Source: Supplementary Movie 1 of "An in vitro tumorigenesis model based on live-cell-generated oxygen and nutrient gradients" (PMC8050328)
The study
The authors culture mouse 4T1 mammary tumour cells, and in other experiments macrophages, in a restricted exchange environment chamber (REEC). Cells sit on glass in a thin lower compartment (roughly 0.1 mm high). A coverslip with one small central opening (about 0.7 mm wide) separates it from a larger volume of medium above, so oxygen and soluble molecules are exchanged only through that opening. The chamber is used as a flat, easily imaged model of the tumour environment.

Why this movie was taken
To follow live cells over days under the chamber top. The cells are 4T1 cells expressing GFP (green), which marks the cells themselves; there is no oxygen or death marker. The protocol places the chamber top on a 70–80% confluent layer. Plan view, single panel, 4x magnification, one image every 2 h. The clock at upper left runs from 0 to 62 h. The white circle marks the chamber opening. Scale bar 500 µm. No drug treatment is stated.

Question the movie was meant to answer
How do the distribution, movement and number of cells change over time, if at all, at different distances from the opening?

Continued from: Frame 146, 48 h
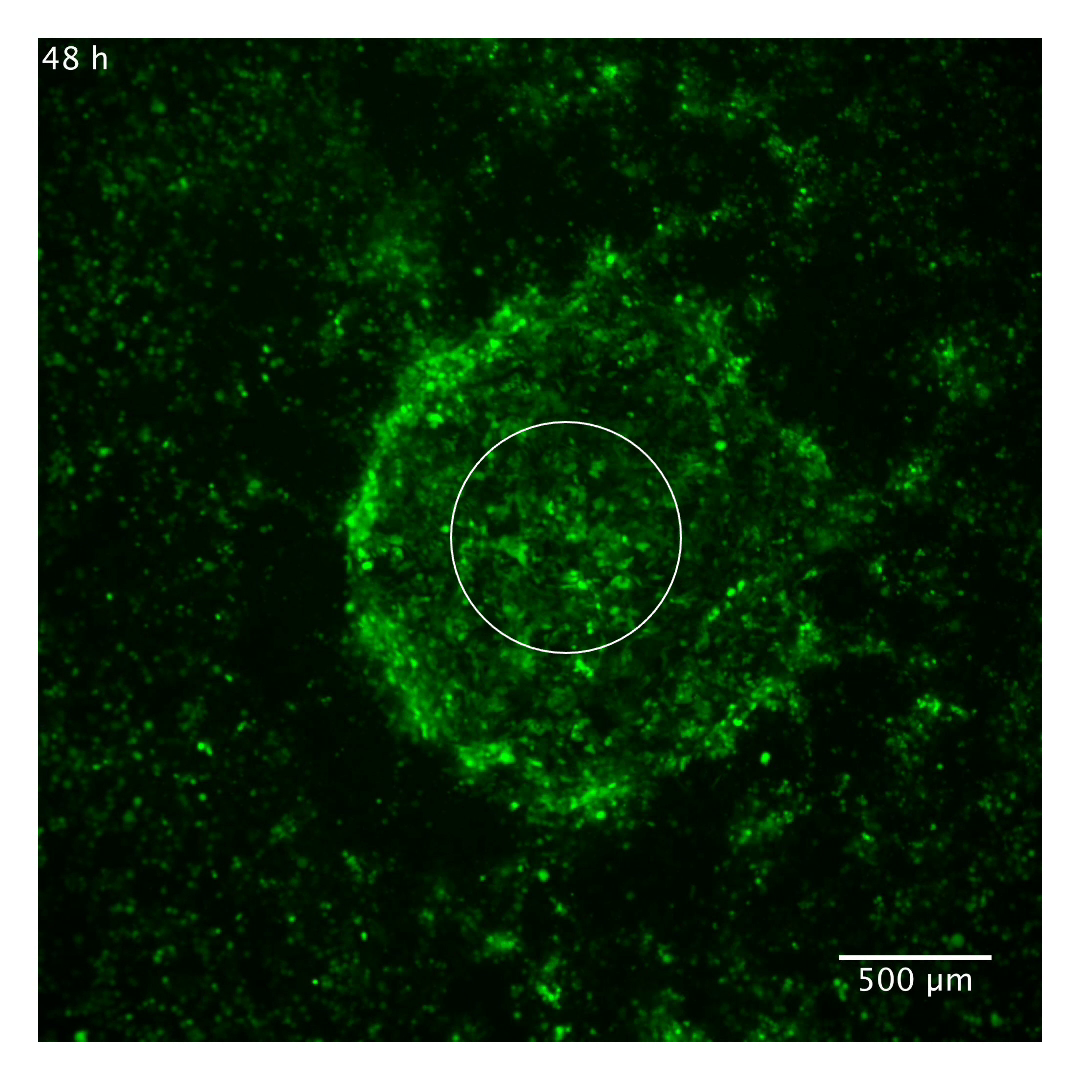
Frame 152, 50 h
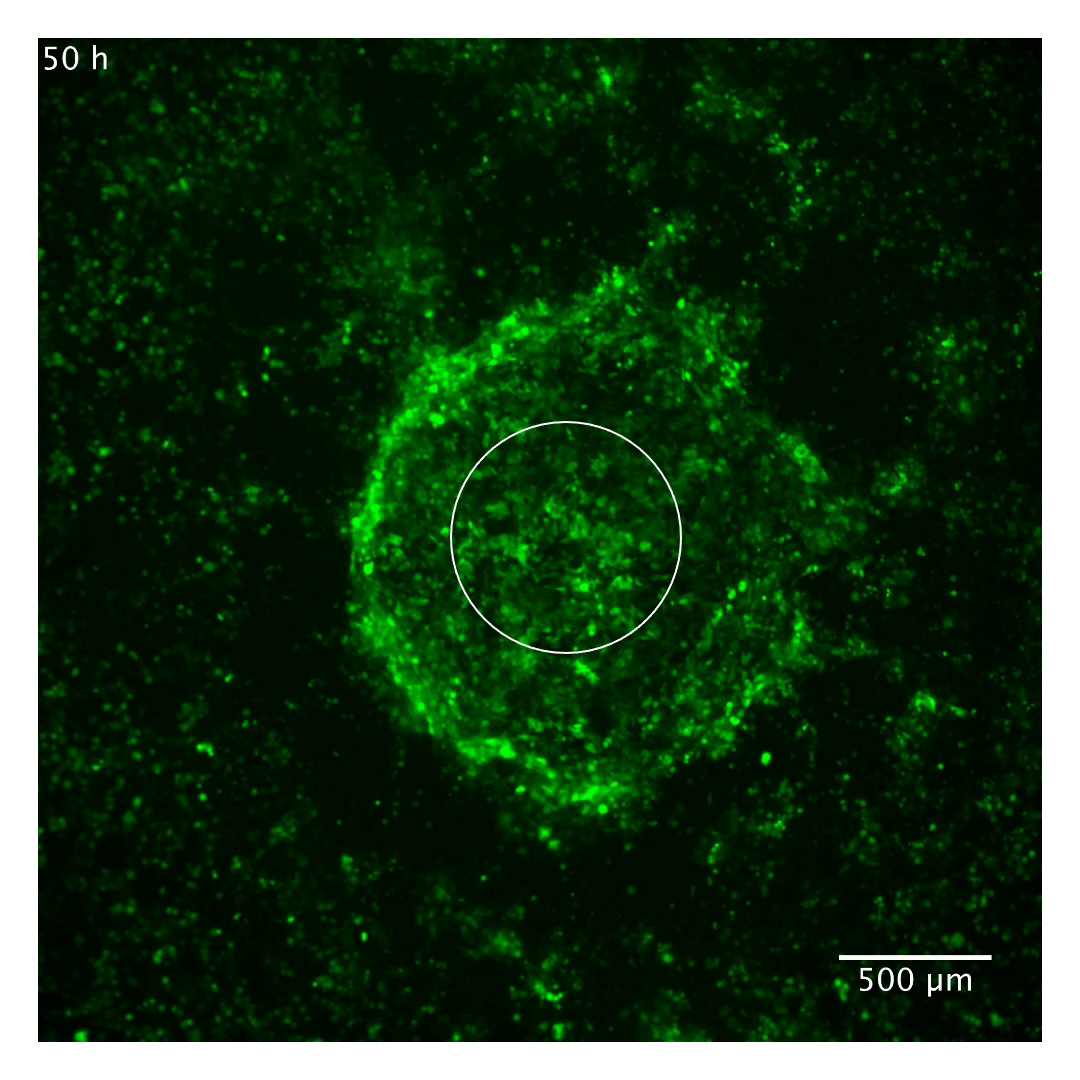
The 4T1 island is still contracting, but the faster movement has passed from the flank that led to sectors that lagged. On the leading flank the margin draws in by only about 20 µm while its GFP-bright band becomes narrower and more continuous. Elsewhere a projecting tip retracts by roughly 70 µm, leaving a smoother outline. Tension along a cohesive margin should pull projections in fastest, whereas crowded cells behind an already compact edge probably resist further shortening; neither force is measured here, and inward crawling could contribute.

Some outlying cells seem to be drawn in too. A small group beyond one edge appears about 130 µm closer, probably pulled by strands after losing its grip, although drift or mistaken identity is possible. Another outer cluster breaks up.

Under the opening, cells change outline and landmarks creep a few micrometres outward rather than inward. The dense band is therefore fed from outside and pressed from within, not formed by a pull that reaches the centre. A bright, compact cell outside the rim, which had itself been drifting outward, disappears without evident daughters: death, detachment or spreading could explain it, so loss may not be confined to the periphery.

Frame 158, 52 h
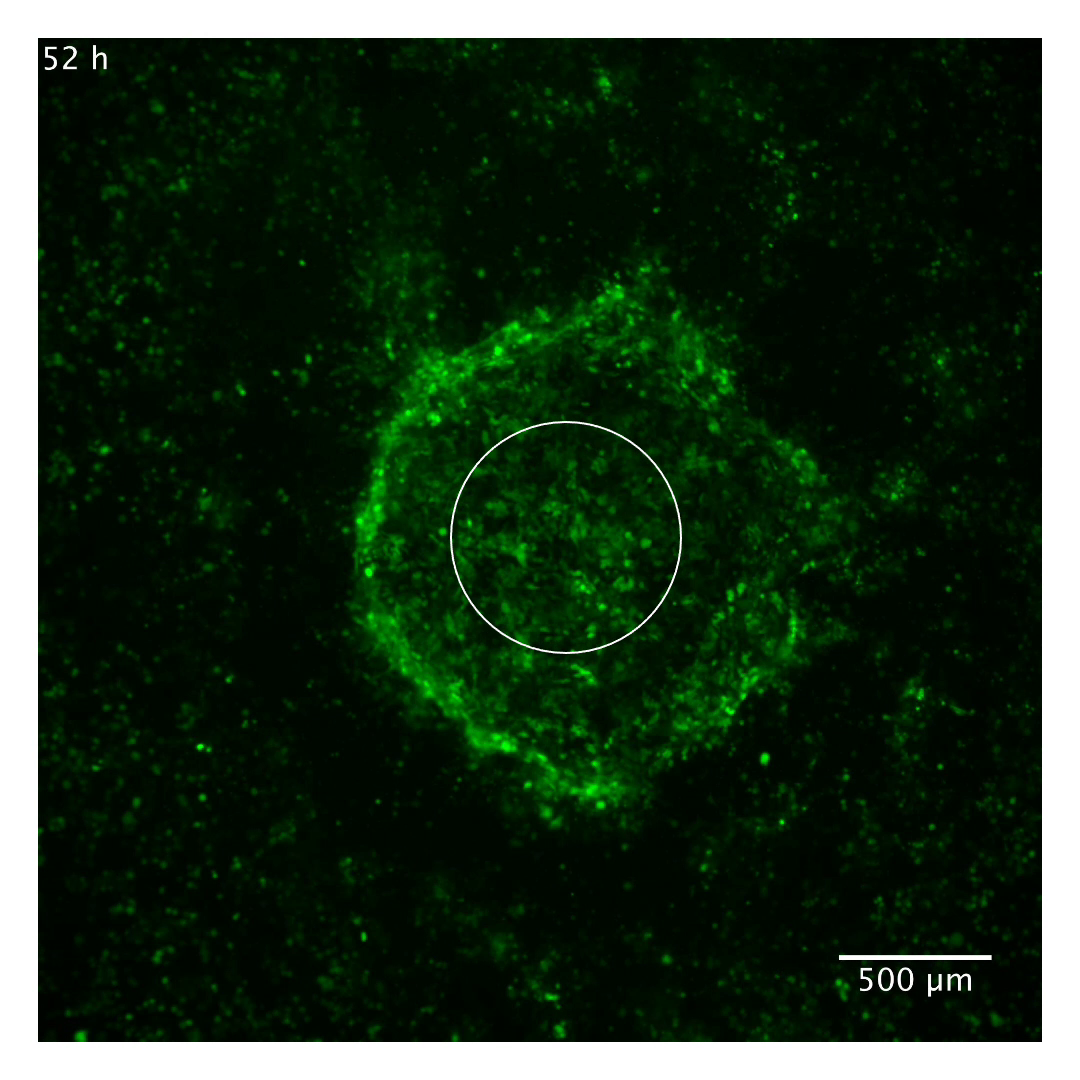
The 4T1 island is behaving more like a cohesive sheet under tension: its margin is pulling taut between a few corners, turning a rounded outline more polygonal. Along and beside the leading flank, bumpy edges become straighter bands of slender, aligned cells, as expected if actomyosin tension runs through linked cells while stronger adhesions pin the corners. A thin projection of cells beyond one corner has mostly gone, with its remnant over 100 µm closer to the island, so it probably snapped or lost its grip and recoiled. The leading edge otherwise moves only about 10–20 µm, supporting my idea that crowding there resists further shortening.

Under the opening, cells change outlines, with at most a few micrometres of outward drift and none inward. One sector of the margin stays ragged, with outward strands.

GFP dims across the island, outer cells and background together, so this drop is more likely optical or display-related than sudden field-wide death. It also makes further loss of outlying cells hard to judge.

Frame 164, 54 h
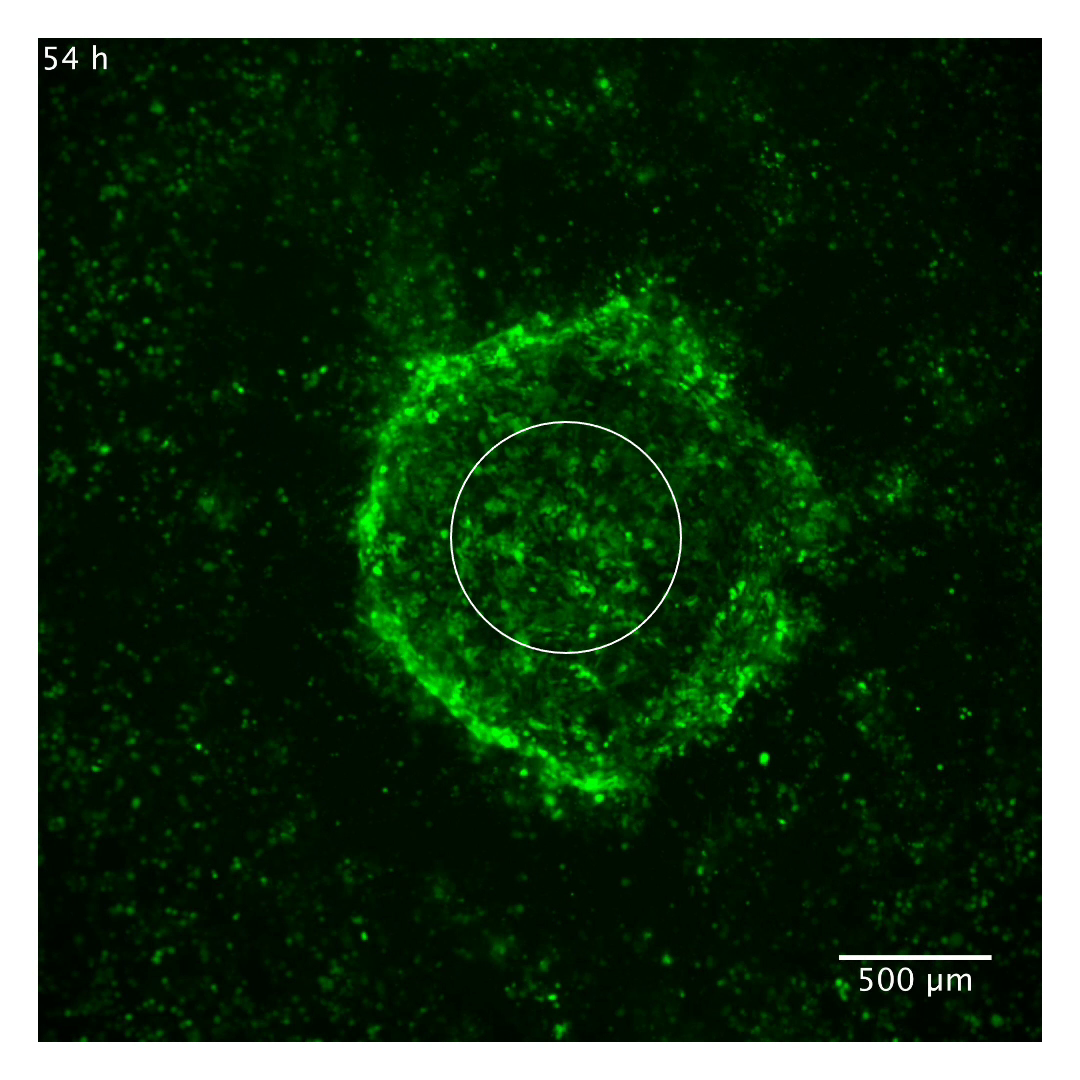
The 4T1 island is now closing its last ragged sector: outward strands on the lagging flank disappear, and the cells they joined gather into a thicker, GFP-bright edge. A pointed tip there pulls back by roughly 80 µm, and the thin arc behind it moves inward and becomes a compact band, leaving a notch between two lobes. Losing outer anchorage probably lets actomyosin tension recoil these cells into the sheet, with or without active crawling inward. An outlying cluster beyond this edge also appears about 150 µm closer to the island, likely drawn in by a failing strand or carried after detaching, though its identity is uncertain.

The flank that led hardly moves, consistent with crowding or firm corner adhesions resisting further shortening. Under the opening, cells still change outline while recognisable clusters shift only some 5 µm, outward, so the inward flow still stops in the band around the margin.

GFP recovers across the island, outer cells and background, supporting an optical or display cause for the 52 h dimming. The many outer dots visible again show that the dimming was not mass cell loss, but not that those cells are alive.

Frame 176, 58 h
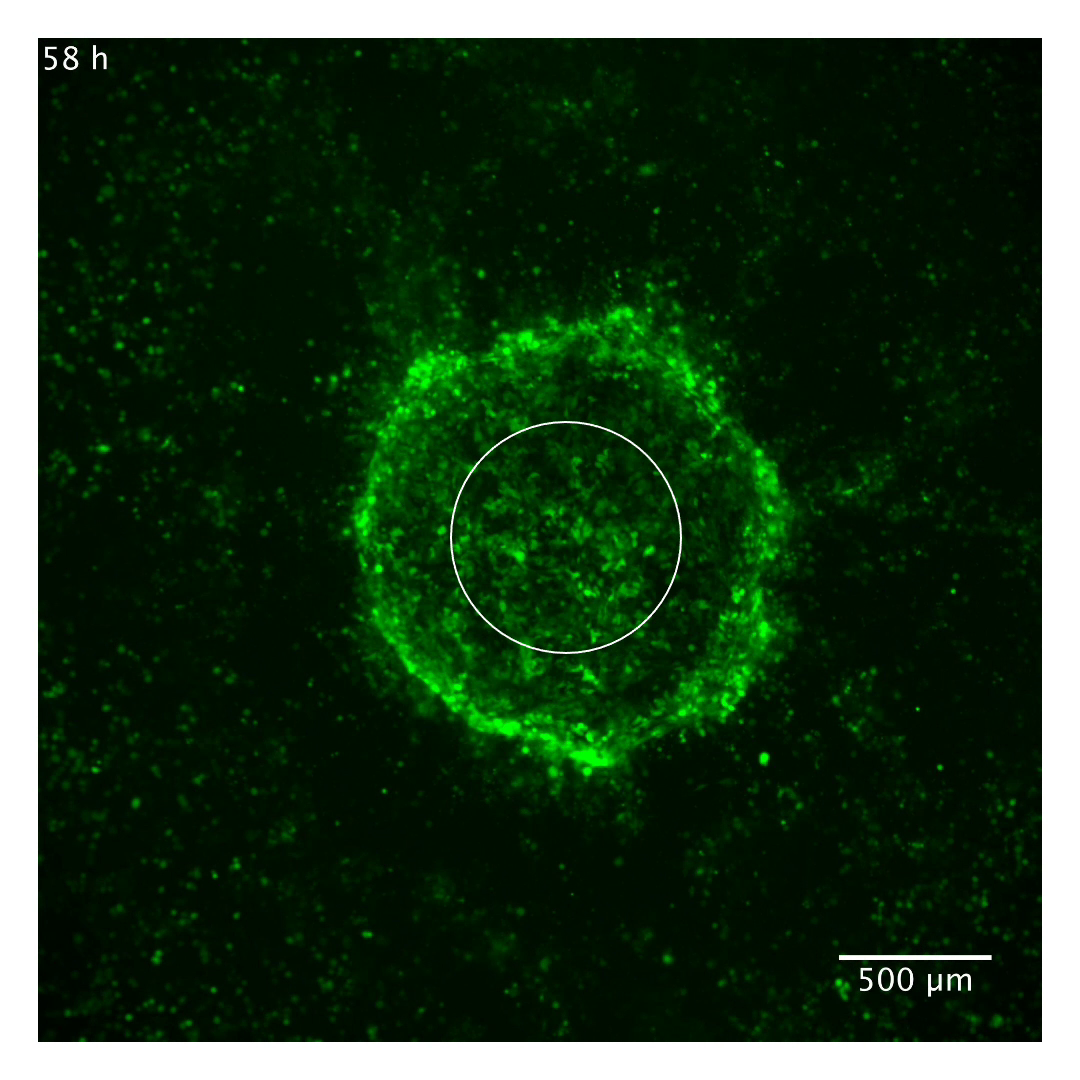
The 4T1 island is rounding up around the opening as its lagging flank catches up. There, the outer lobe withdraws by over 100 µm in 4 h, spread across both intervals, and its loose cells condense into a narrow GFP-bright band joining the neighbouring margin; the notch beside it becomes shallower. The remaining pointed tip retracts by roughly 70 µm, while the leading flank barely moves.

The edge now lies about 300–400 µm beyond the rim on nearly every side. Tension alone could round the island but need not centre it, so exchange through the opening probably sets where cells stop, either because they crawl inward until supply suffices or because only there can they stay attached. My 38 h view that distance alone does not set the edge now looks too strong: much of the asymmetry was delay.

Cells beneath and just outside the opening drift about 10 µm outward while groups near the lagging margin move some 45–50 µm inward, so the band forms where two flows meet. Spreading or division in the well-supplied centre could drive the outward one. A bright object outside the margin stays put, arguing against general drift. Outer cells look dimmer, which may be focus; GFP cannot separate this from death.

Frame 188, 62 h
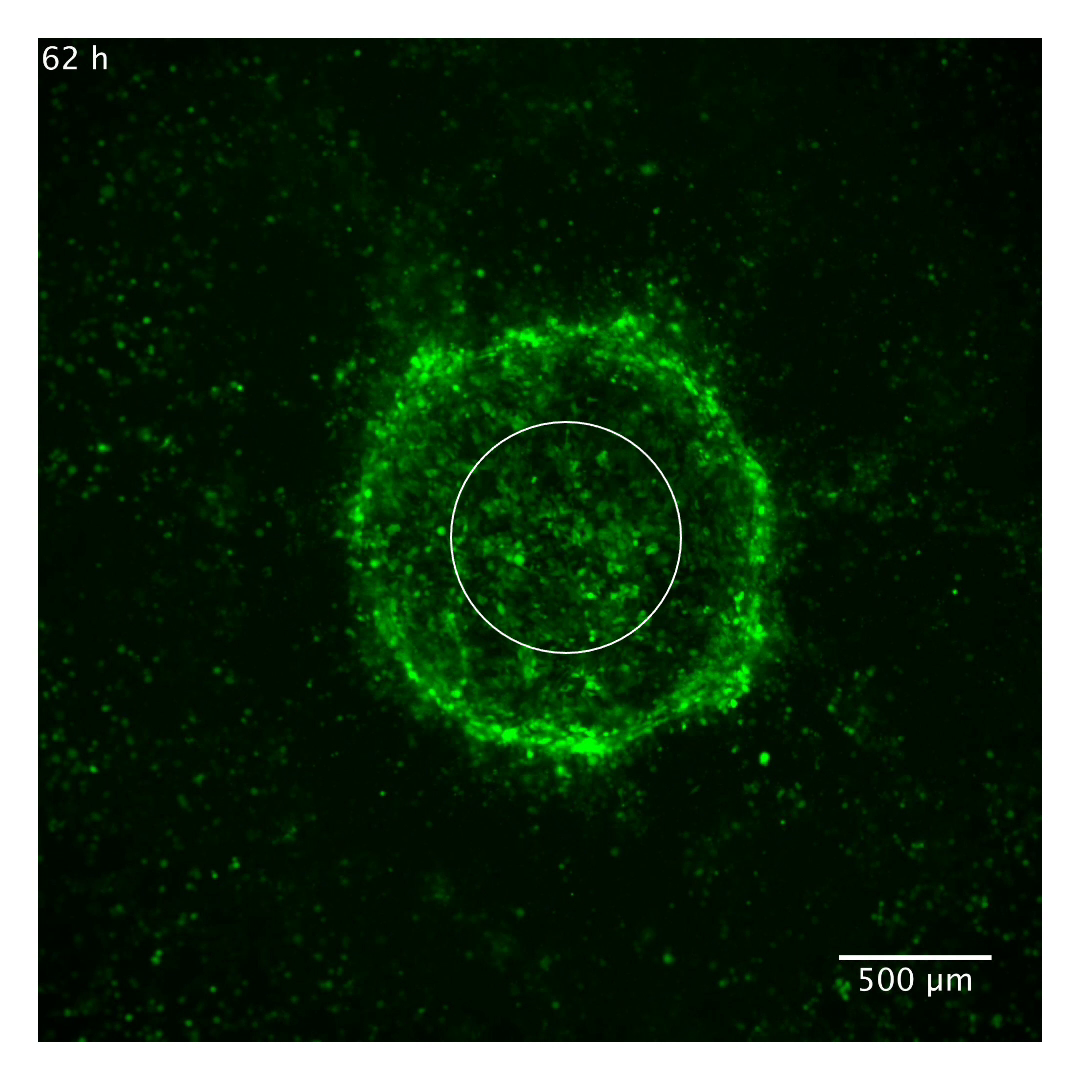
The 4T1 island is still tightening, but more slowly, as it approaches a near-circular form around the opening. The lagging flank and the last pointed tip draw in by roughly 30–50 µm over 4 h, and the tip flattens into the GFP-bright band. As the outline evens out, tension has fewer projections to pull in, and crowded cells probably resist further shortening.

The flank that led has reversed slightly: its band moves some 10–25 µm outward and becomes looser and more beaded. Pressure from the spreading sheet inside could push it, or cells there may be rounding or weakening at the limit of adequate exchange.

The margin now sits about 300–400 µm beyond the rim all round, fitting a supply-limited radius, though oxygen was not measured. Cells beneath the opening drift only a few micrometres, and outer dots persist without regrouping.

Over the last 30 h, recognisable groups that began about 570 µm beyond the rim have travelled some 240 µm inward, while those near the rim moved about 65 µm outward. The final island thus reflects collective inward movement of the surrounding layer into a ring, plus spreading from the centre and loss or detachment farther out, rather than a sparse periphery simply dying away. No cells stream to the opening itself. GFP cannot separate crawling from contraction, partition death from detachment, or count divisions inside.

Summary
4T1 cells under the coverslip depend on exchange through one opening, so consumption and waste production should create gradients with distance; none was measured. At 0 h the patchy layer looked similar beneath the opening and more than 1 mm away. Cells close to the rim shifted some 10 µm inward in the first 2 h. By 4–10 h, cells beneath the opening kept changing shape and contacts while most outer cells held still, so motility differed before cover did. From about 8 to 30 h the layer moved very slowly in two senses: outward by about 20 µm around the rim, inward by about 12 µm some 500–700 µm beyond it. From 28–34 h the inward movement accelerated on one flank, gaps tore open, and by 38 h a cell-poor crescent bordered a continuous sheet. By 50 h the sheet had separated from most of the periphery; the lagging flank then drew in, leaving a near-circular island at 62 h, about 300–400 µm beyond the rim. Its bright edge formed where cells moving in from outside met a sheet spreading from the centre. Sparse dots remained outside, of unknown viability.

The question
The movie answers distribution and movement well, number less so. Distribution: broadly uniform at 0 h, asymmetric at 38 h, and by 58–62 h a centred island with a dense edge, a cell-poor zone and scattered dots. Movement: between 30 and 62 h, groups that began about 470 and 570 µm beyond the rim and could be followed moved roughly 160 and 240 µm inward, about 5–7 µm/h on average, while cells beneath and near the opening drifted 30–65 µm outward. This is collective inward movement into a ring, not a stream to the opening; many of the farthest groups could not be followed. Number: relative to the centre, GFP within about 420 µm of the rim rises by some 60% from 30 to 62 h, while the total within about 1.1 mm of the rim stays nearly constant. Redistribution inward explains this more simply than peripheral loss alone, though growth inside balancing loss outside would look the same. Resolved bright spots rise by about a fifth beneath the opening after 26 h and fall by more than half far out; they are not true cell counts. Breast tumour cells confined under glass crawl toward oxygen (PMC9667613), so migration up a gradient is a likely driver, alone or with contraction of a cohesive sheet.

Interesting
1. Slow opposite drifts precede the tear by many hours, then most of the perimeter separates within about 12 h. Cells may start to migrate, or tension may rise, when energy reserves or acid tolerance reach a threshold. The timing is clear, the cause a guess. Image oxygen, pH and ATP reporters together, and vary glucose, buffering or seeding density.

2. The margin becomes GFP-bright where inward and outward movements converge, roughly 250–300 µm beyond the rim. Crowding is well supported; crawling and contraction are not separated. Track sparse nuclear-labelled cells, block respiration or EGFR (both blunt oxygen-directed migration in mammary cells; PMC6208388, PMC9667613), inhibit myosin, and cut the margin by laser. A proliferation block would test whether division drives the outward drift; in the companion movie, the disk expands after the top is removed, with marked cells migrating and dividing.

3. Many outer cells persist as small, separate GFP-positive dots at 62 h. They could be dormant survivors or dead cells still holding GFP. In the companion movie, compact bright objects beyond the disk show no obvious spreading over 48 h once exchange is restored, which leans toward non-recovery but may not show the same cells. Add a membrane-integrity dye and caspase reporter, then lift the top.

